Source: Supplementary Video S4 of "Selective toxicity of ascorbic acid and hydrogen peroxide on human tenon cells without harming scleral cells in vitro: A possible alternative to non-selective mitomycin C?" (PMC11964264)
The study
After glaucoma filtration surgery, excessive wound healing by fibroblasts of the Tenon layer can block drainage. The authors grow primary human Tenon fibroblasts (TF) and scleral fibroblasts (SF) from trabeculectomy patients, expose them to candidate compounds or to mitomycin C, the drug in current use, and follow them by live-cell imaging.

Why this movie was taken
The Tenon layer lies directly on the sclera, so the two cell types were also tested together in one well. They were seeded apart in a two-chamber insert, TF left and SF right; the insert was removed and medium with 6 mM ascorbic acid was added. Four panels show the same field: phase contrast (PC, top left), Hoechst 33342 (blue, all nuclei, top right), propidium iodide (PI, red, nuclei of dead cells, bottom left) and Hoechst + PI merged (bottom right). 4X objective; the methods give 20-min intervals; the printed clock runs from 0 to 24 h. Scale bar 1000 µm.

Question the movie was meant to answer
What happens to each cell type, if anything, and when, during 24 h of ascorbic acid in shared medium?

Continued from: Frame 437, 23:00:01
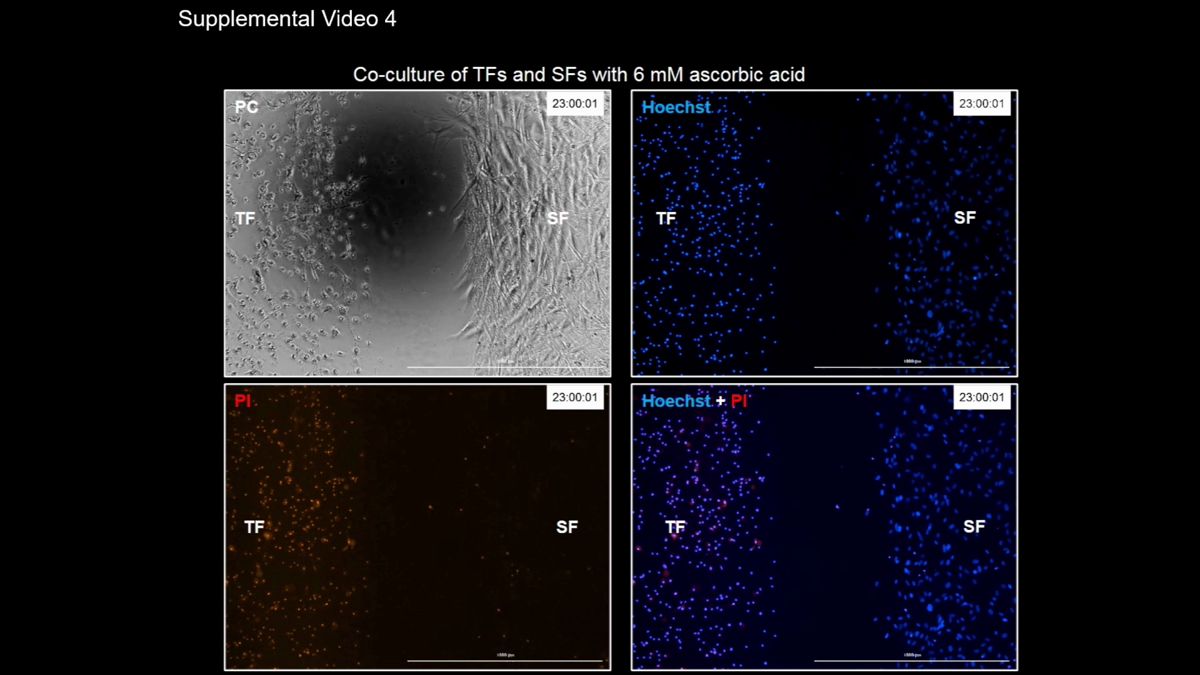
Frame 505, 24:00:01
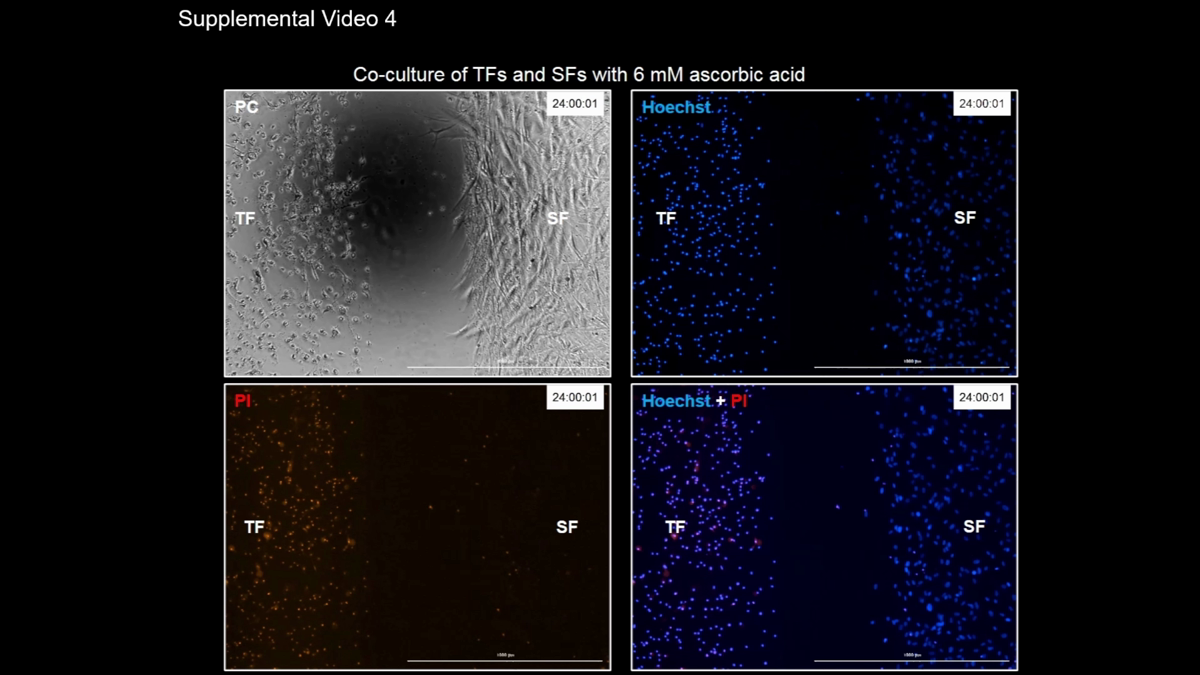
The culture ends with the two fibroblast populations in opposite states: the Tenon cells are dead and the scleral cells are alive. During this last hour the Tenon bodies and their small, PI-positive nuclei stay fixed, still attached, with no recovery. The scleral fibroblasts keep reshaping, as processes at their front change form and some nuclei shift slightly, while PI still marks only scattered nuclei among them. The gap remains largely open, so their migration is slow; without an untreated co-culture, I cannot say whether ascorbate slows it.

Over the day, Tenon cells retracted within hours, began admitting PI at about 10 h and were almost all permeable by 19 h. Scleral cells survived the same medium at similar density with few deaths. In the authors' companion movies, catalase keeps Tenon cells alive in 4 mM ascorbate, and 500 µM hydrogen peroxide alone kills most Tenon cells while sparing most scleral ones. Peroxide is therefore the likely killer here too, although what makes scleral cells tolerant is not shown. Scleral survival to 24 h also does not exclude later or non-lethal damage.

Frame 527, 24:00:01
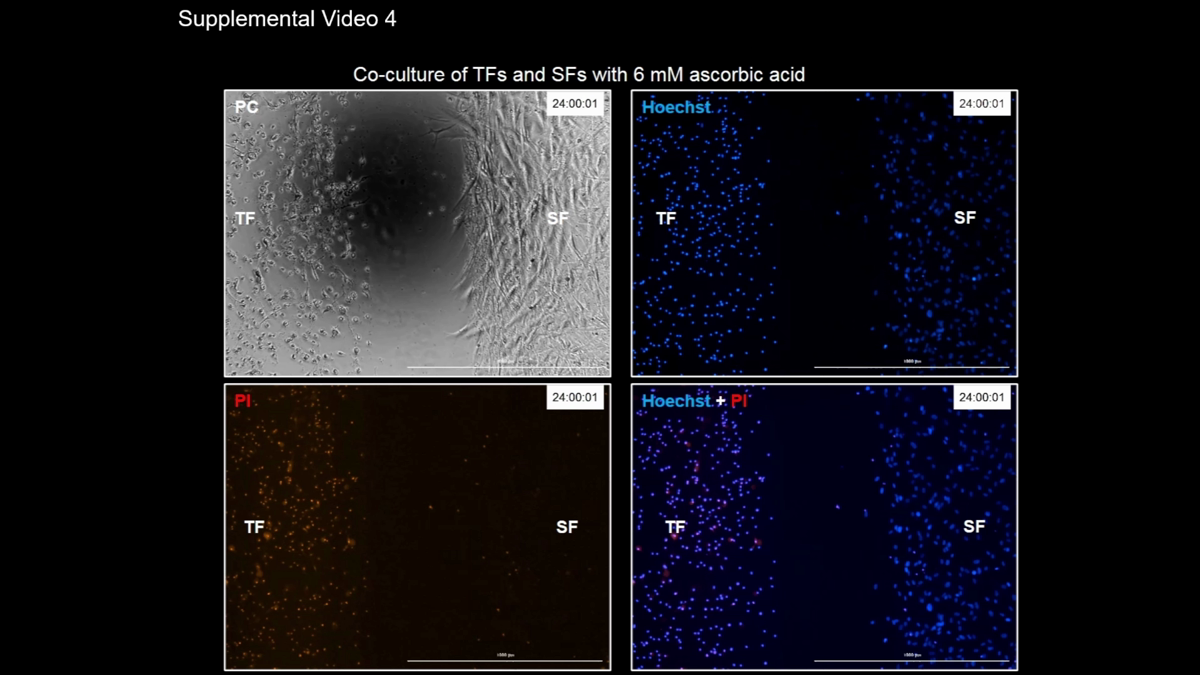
Neither fibroblast population has changed, because the printed clock still reads 24:00:01 and every cell body and nucleus keeps its place: this is the final time point held on screen. The stillness of the scleral cells therefore does not mean that their migration has stopped, and it adds no evidence about the Tenon cells beyond the endpoint already reached.

The held image confirms how closely death follows cell origin. Tenon cells remain as small, rounded bodies whose compact nuclei almost all carry both Hoechst and PI, whereas scleral cells across the gap are elongated, with larger, oval nuclei that nearly all exclude PI. Since both shared the same medium and have similar nuclear density, this supports a difference in the cells' own tolerance, probably in peroxide handling. PI reports membrane integrity only, so the scleral cells' longer-term health and ability to divide remain untested.

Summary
Two human eye fibroblast populations shared one medium containing 6 mM ascorbic acid but met opposite fates. At 0 h both were spread at similar density, and almost all nuclei excluded PI. Tenon fibroblasts may have begun narrowing by 2 h and were clearly retracting by 5:40, then shrank and rounded while most membranes still held. PI entered scattered Tenon nuclei from about 10 h, reached about 40% by 13:40, 85% by 17:00 and nearly all by 19:20, first at the gap edge and last in the crowded zone. Dead cells mostly stayed attached, and none recovered by 24 h.

Scleral fibroblasts had a few early PI-positive nuclei around 5:40 but no later wave of death. They became narrower and better aligned, sent processes into the gap from about 9 h, and by 24 h a few nuclei had moved up to about 100 µm toward it.

In cancer cell lines, millimolar ascorbate kills through hydrogen peroxide and catalase activity tracks resistance (PMC3404974). Tenon cells probably exhaust their peroxide defences or ATP while scleral cells cope, but this movie measures none of these.

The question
Tenon fibroblasts die and scleral fibroblasts largely survive. Tenon cells are retracted at 5:40, many are rounded and about 40% PI-positive at 13:40, and nearly all nuclei carry Hoechst and PI at 19:20 and 24:00. Scleral cells in the same frames stay attached and elongated, with only scattered PI-positive nuclei.

The movie answers clearly what happens to each type and when, within 24 h in this well. Cause needs the authors' companion movies: untreated Tenon cells stay spread and 6 mM ascorbate rounds them even when grown alone, while scleral cells survive it; catalase protects Tenon cells in 4 mM ascorbate; and 500 µM hydrogen peroxide kills most Tenon but few scleral cells. Together these point to peroxide and to cell type. One field cannot show variation between patients, and PI identifies membrane failure, not the death pathway.

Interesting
First, Tenon cells retracted at least four hours before PI rose, whereas their nuclei shrank only around and after PI entry. Commitment to death may therefore precede rupture by hours, without obvious early nuclear condensation. The order is clear; the timing of commitment is not. Adding catalase or removing ascorbate at successive times, with ATP and caspase reporters, would test this.

Second, crowded Tenon cells became permeable two to three hours later than sparse ones. Neighbours may jointly clear peroxide, or PI may simply lag there. I am fairly confident of the pattern, but not of its cause. A density series with a peroxide sensor would test it; the difference between the cell types is not explained by overall density, which was similar.

Third, surviving scleral cells narrowed and aligned, and a few edged into the gap. Untreated scleral cells grown alone reshape similarly, so this is probably ordinary reorganisation and polarisation rather than stress. The reshaping is clear, the migration modest. Tracking treated and untreated scleral cells across the same gap beyond 24 h, with proliferation and actin markers, would show whether ascorbate slows them.

